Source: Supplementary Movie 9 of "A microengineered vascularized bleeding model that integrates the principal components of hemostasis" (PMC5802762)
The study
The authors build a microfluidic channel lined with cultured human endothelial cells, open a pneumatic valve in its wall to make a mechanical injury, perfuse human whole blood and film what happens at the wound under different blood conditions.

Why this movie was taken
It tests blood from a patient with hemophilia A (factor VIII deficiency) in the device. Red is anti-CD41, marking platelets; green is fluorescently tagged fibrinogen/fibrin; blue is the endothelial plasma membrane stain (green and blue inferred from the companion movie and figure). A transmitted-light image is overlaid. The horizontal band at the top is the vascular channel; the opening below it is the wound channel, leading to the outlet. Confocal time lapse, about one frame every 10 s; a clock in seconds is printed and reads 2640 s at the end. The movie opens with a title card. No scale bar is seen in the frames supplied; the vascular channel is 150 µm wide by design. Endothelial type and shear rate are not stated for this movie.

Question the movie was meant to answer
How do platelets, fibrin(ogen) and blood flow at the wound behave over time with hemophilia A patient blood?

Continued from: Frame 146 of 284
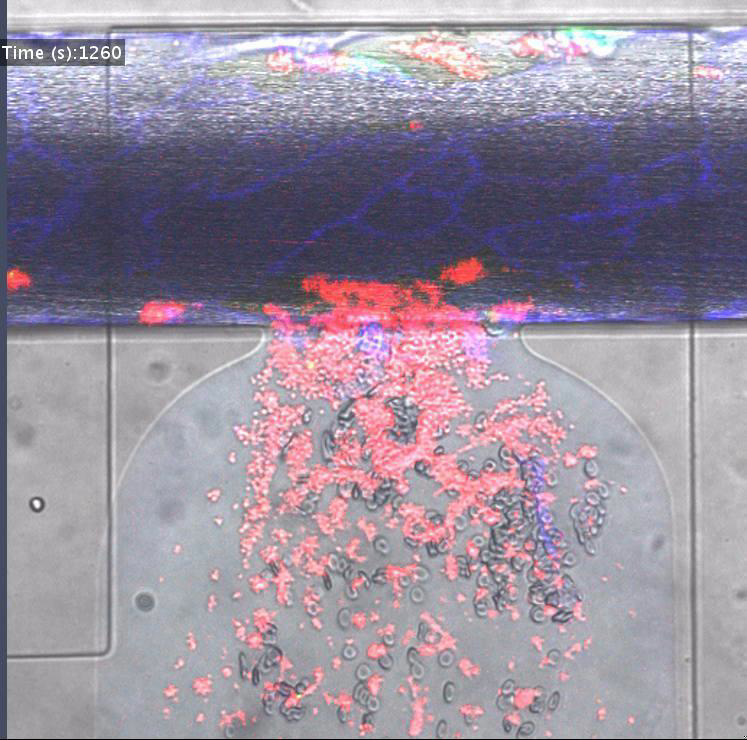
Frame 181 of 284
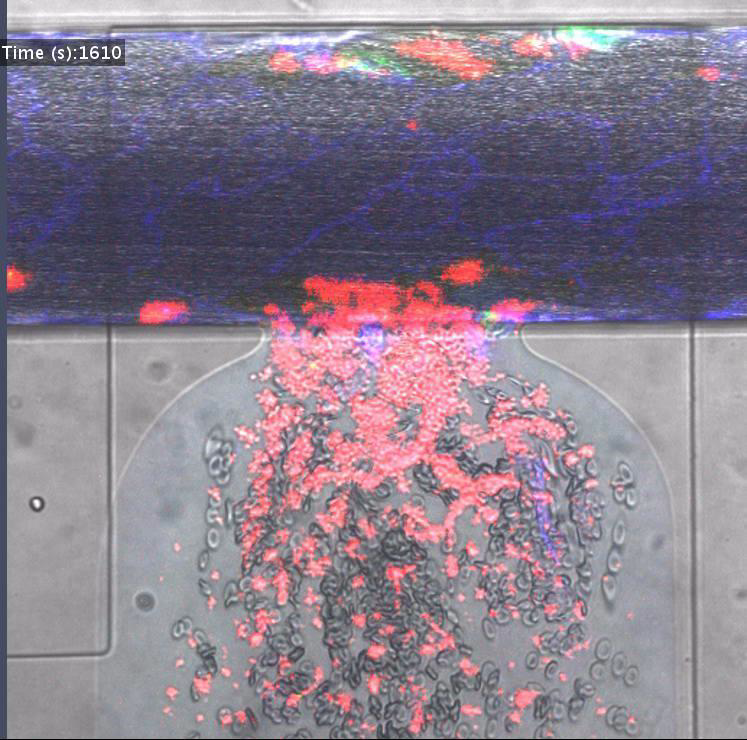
The platelet plug is now leaking in pulses rather than sealing. Red cells crowd below the hook at 1490 s, largely clear by 1550 s, then return more densely at 1610 s, when some line up along both outer sides of the wound channel, beyond the platelet clusters. Their distinct outlines suggest slow movement, so pressure is probably opening and closing weak paths through or around the aggregates, some perhaps outside the imaged plane.

Platelets meanwhile consolidate the mouth: CD41 clusters merge, their area there grows by about a tenth, and the red-cell pocket inside the hook shrinks, while the lumen-side cap barely changes. Growth has thus become local infilling, which may divert blood toward the flanks.

The blood in the vessel is denser toward the opposite wall than at 1260 s, so supply has recovered. It is no denser at 1610 s than in the lull at 1550 s, however, so red-cell supply alone cannot explain this surge. Fibrin(ogen) begins to build as a small patch at one wound edge, next to platelets and a membrane-stained cell, but elsewhere stays as spots without a network. That is consistent with poor fibrin reinforcement at 27 min, though not proof that it causes the leakage.

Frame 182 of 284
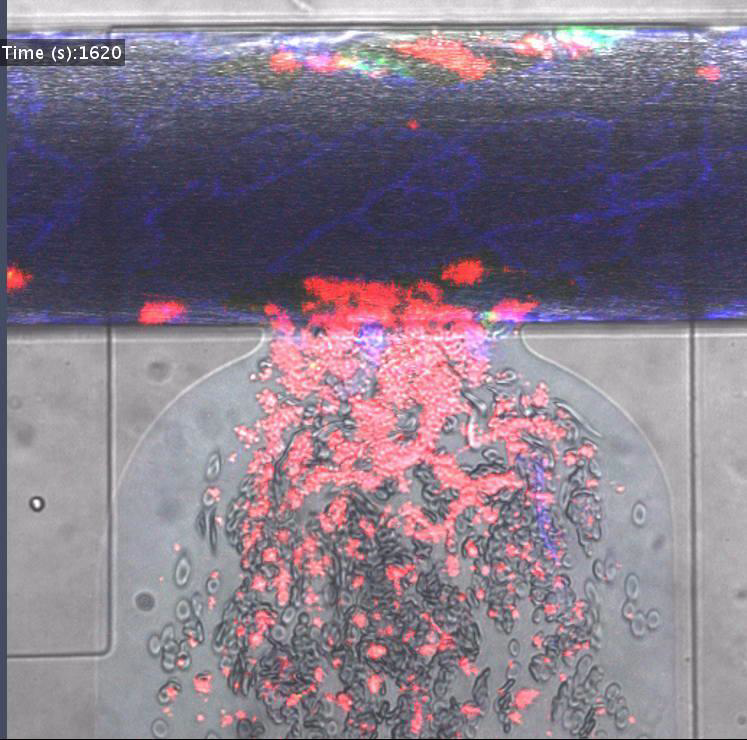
The leak surge is strengthening, with red cells now being driven through narrow clefts inside the platelet plug. At 1610 s those clefts held mostly separate, compact red cells. By 1620 s long, drawn-out cells curve through the passage on one side of the hook and skirt its opposite flank, while denser red cells fill the space beneath. The stretching probably reflects faster passage through tight gaps, by real deformation or by movement during scanning. The outer rows of red cells have rearranged and thinned near the mouth, so they were drifting rather than lodged.

CD41 clusters and the lumen-side cap keep their places, so blood appears to be finding pores between adherent platelets rather than tearing the plug away. Packed red cells also extend slightly farther toward the opposite wall of the vessel, so a richer supply may contribute alongside pressure. Fibrin(ogen) is unchanged, with no visible network spanning these pores.

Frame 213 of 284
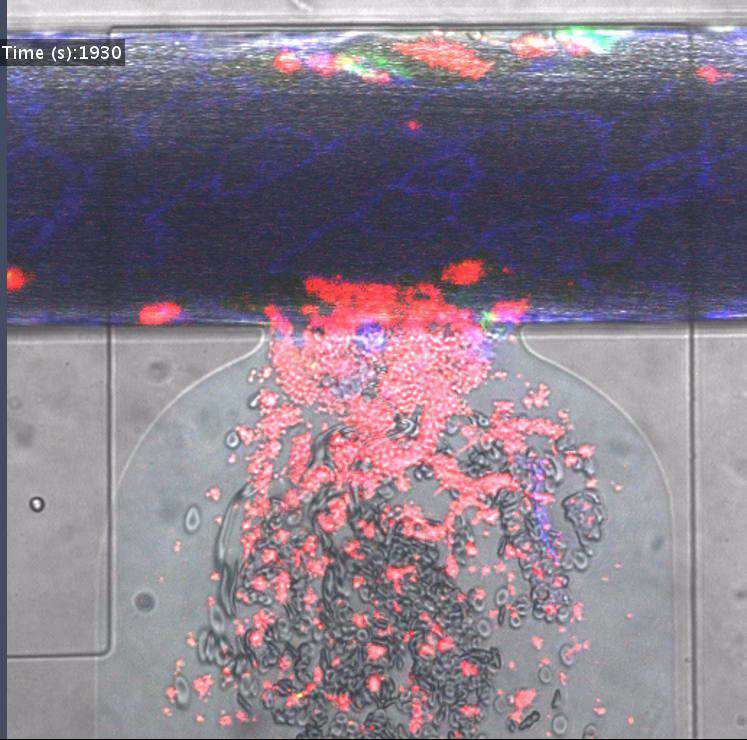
The platelet plug is changing little, and its leak still pulses. The surge at 1620 s ebbs by 1670 s and red cells are sparsest around 1770 s. By 1830 s long, drawn-out cells course down one flank, and by 1930 s red cells again pack beneath the hook while others curve through a narrow slit inside it. That slit carries drawn-out cells from 1830 s onward, so it is probably a persistent weak channel that opens and narrows with pressure.

Platelets form a nearly continuous mass just below the mouth, but their CD41 area there grows only by about 6%, and the clusters keep their places to within about 1 µm. Slow infilling is therefore likelier than bulk contraction. The opposite flank, by the membrane strand, thins to a few lodged clumps, so the leak has narrowed to fewer routes rather than stopped. Lumen-side platelets barely change.

Fibrin(ogen) enlarges somewhat at the one wound edge and on the opposite wall, and marks isolated spots elsewhere, including one on a downstream platelet cluster, with no network across the plug. At 32 min, platelets persist without making the plug durably tight, as weak fibrin support would predict.

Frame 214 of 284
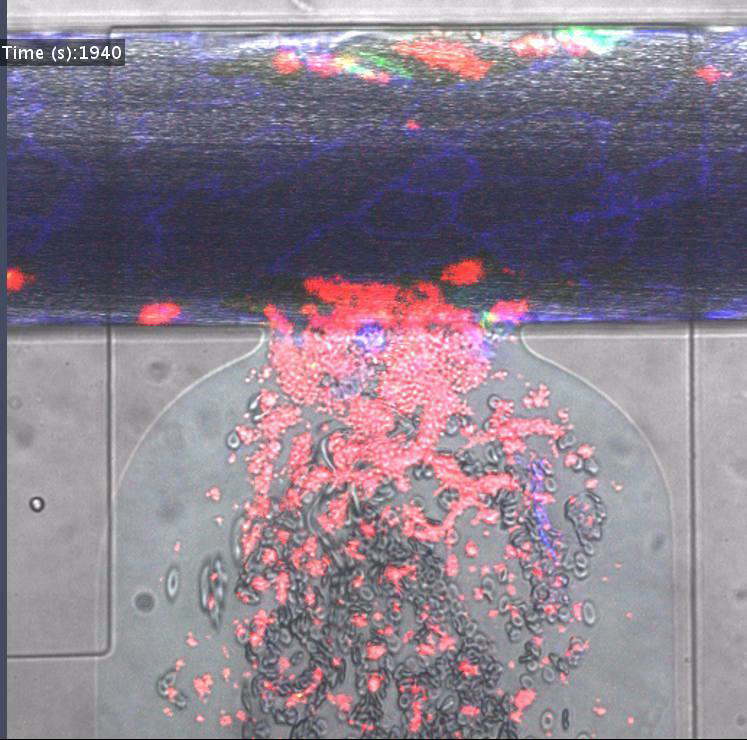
The leak dips only slightly as the blood in the vessel becomes uneven again. Between 1930 and 1940 s, the red-cell-poor layer along the wall opposite the wound widens to more than a third of the lumen, with a fairly sharp edge against the denser stream. Endothelial borders and wall-bound platelets stay put, so the blood itself has probably changed, as at 1250 s, perhaps through upstream settling or uneven delivery.

In the same 10 s, the long red cells skirting the plug's outer flank mostly disappear, leaving a few loose cells there, and fewer drawn-out cells occupy the slit inside the hook. Red cells covering the channel below decrease only from about 10% to 9%, and on the side of the membrane strand they slightly increase. CD41 clusters barely move, so new platelet growth is unlikely to have closed the flank route. A brief drop in driving pressure could both slow escape and disturb the stream, but a change this small may be ordinary fluctuation.

Red cells still crowd beneath the hook, so this is not a seal. Fibrin(ogen) is unchanged.

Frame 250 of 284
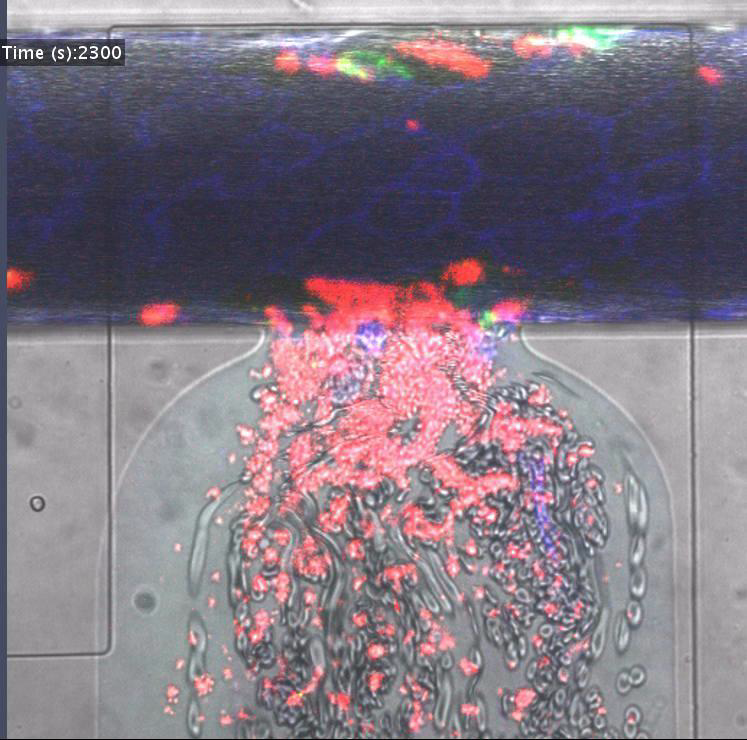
The platelet plug is failing again: blood reopens the flank beside the membrane strand, so the earlier loss of that route was temporary. Drawn-out red cells already stream there from about 1960 s, and cells pack densely around the strand by 2120 s. From about 2080 s, and strongly from 2140 s, jagged, smeared cells emerge from a cleft in the platelet mass just above it, probably because fast flow shifts them during scanning. Similar serrations mark a central seam below the mouth by 2300 s. Long red cells also stream beneath the hook, and others line both outer flanks, so bleeding is now broad and sustained.

Platelets meanwhile fill the hook's interior, reducing its slit to thin streaks and a small pocket. Because the clusters keep their positions, new platelets are a likelier cause than contraction. This infilling may divert pressure toward the weaker flank; denser blood across the lumen may add red cells. The lumen-side cap barely changes.

Fibrin(ogen) keeps growing at one wound edge and appears faintly on the lumen side of the plug, but no network spans the leaking clefts. At 38 min, adherent platelets persist but still cannot seal the wound, consistent with poor fibrin reinforcement.

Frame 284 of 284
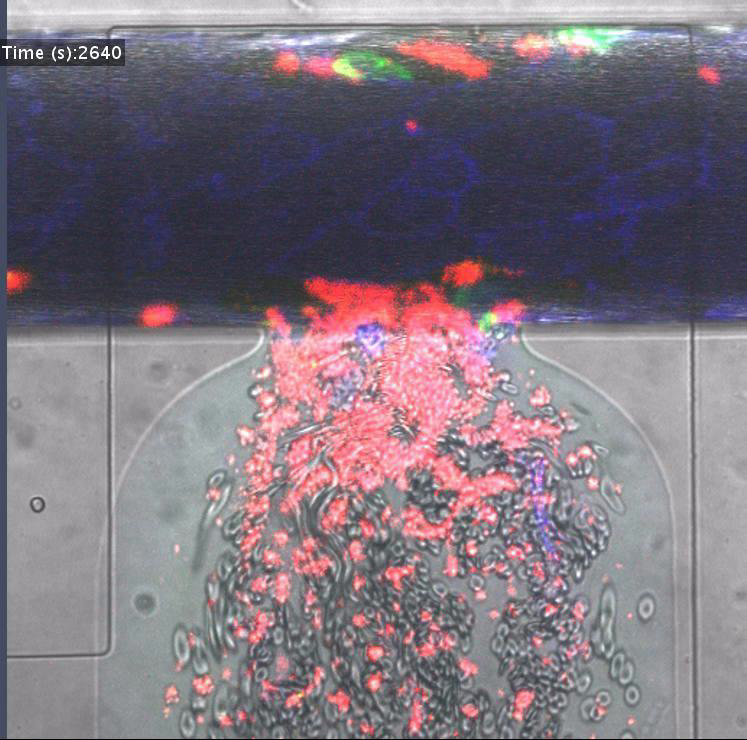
The platelet plug never seals: at 44 min it still leaks through several paths that take turns. Jagged, smeared cells mark fast flow both in the cleft above the membrane strand and in a central seam just below the mouth. The cleft quiets, runs again strongly around 2510 s, and carries few cells by 2640 s, while the central seam stays active. Red cells also thread as fine stripes across the hook's interior, so the infilling there left it permeable. Flow along the outer flanks swells and ebbs, with long streams at 2410–2470 s that are mostly gone at the end.

Downstream, red cells pack more densely between anchored CD41 clusters, most of all around 2470–2600 s, then thin somewhat by 2640 s. The lumen-side cap hardly changes and downstream clusters keep their places, so platelet adhesion is durable even as weak paths open and close.

Fibrin(ogen) is strongest on the opposite wall and forms a compact patch at one wound edge, but it remains sparse spots across the rest of the plug. Platelet accumulation without a visible fibrin network fits deficient thrombin amplification; showing that it causes the leak would require factor VIII-corrected blood from this patient.

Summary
Hemostasis here depends on platelets capturing at the injured wall, aggregating, and being reinforced by thrombin-generated fibrin; low factor VIII should mainly weaken the last step. Endothelium at the mouth was already shifting before blood arrived. Platelets flowed out and adhered from 60 s, and with torn cells they almost shut the wound at 100–110 s. Red cells trickled through at 120 s, then burst out as a jet by 130–140 s. Platelets held beside the gap, and their clusters merged into a hook-shaped plug that blocked one stream by 510 s while blood escaped around it.

Red-cell escape nearly stopped at 1240 s, without visible platelet growth and after the vessel's blood began thinning. A trickle resumed by 1260 s, a pulse came near 1490 s, and a larger surge at 1610–1620 s. Platelets slowly kept filling the mouth, but the flank beside the torn membrane strand reopened by 2120–2180 s, and red cells still threaded the plug at 2640 s. Fibrin(ogen) collected on the opposite wall from about 690 s and slowly at one wound edge, but elsewhere at the wound stayed as sparse spots without a visible network.

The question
The movie answers the descriptive question fairly clearly: platelets adhere early and persist, fibrin(ogen) at the wound stays sparse, and bleeding slows and shifts without stopping durably in 44 min. Frames 26–34 show adhesion, brief closure and breakthrough, 89–125 plug growth, 144–146 the near-arrest, and 182, 250 and 284 the persistent leak.

It answers only partly why. In the companion healthy-donor movie, fibrin(ogen) spreads over the mouth from about 600 s and red cells stop streaming by about 930 s, which supports the contrast, although donors and display settings may differ. In other flow assays, factor VIII below 5% did not support fibrin fibres whereas 5–30% did [PMC3827262]; this patient's level is not given. In the companion von Willebrand factor-blocked movie, red cells stream again despite abundant fibrin(ogen), so sparse fibrin is not the only route to a leaky plug. Thrombin is not measured, the label does not separate fibrinogen from fibrin, and there is no factor VIII-corrected blood.

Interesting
1. The plug stays anchored while its leak paths move. Conduits inside the hook, along its flanks and through its centre open and narrow, suggesting a porous aggregate in which closing one route loads another. Clusters stay within about 1 µm between measured times from 450 s on, so bulk contraction, reported for healthy blood in this study, is not evident here. I am confident of the shifts, less so of the cause. Pressure recording, fast three-dimensional imaging and tracking of sparsely labelled platelets could test it.

2. Fibrin(ogen) collects most on the wall opposite the wound, over membrane-stained cells beside a bare patch filled with platelets; some of these cells were blebbed and moving before blood arrived. Damaged endothelium, local tissue factor or simple fibrinogen binding could localise it. The deposits are clear, their nature uncertain. A fibrin-specific antibody, tissue factor blockade or a thrombin inhibitor would discriminate.

3. The near-arrest at 1240 s followed thinning of the vessel's blood, so supply or driving pressure may have caused part of it. Over the rest of the movie, red-cell density in the vessel does not track escape, and the dip at 1940 s was slight. Confidence that supply matters in general is low. Controlled hematocrit and pressure, with a plasma tracer, could separate these effects.

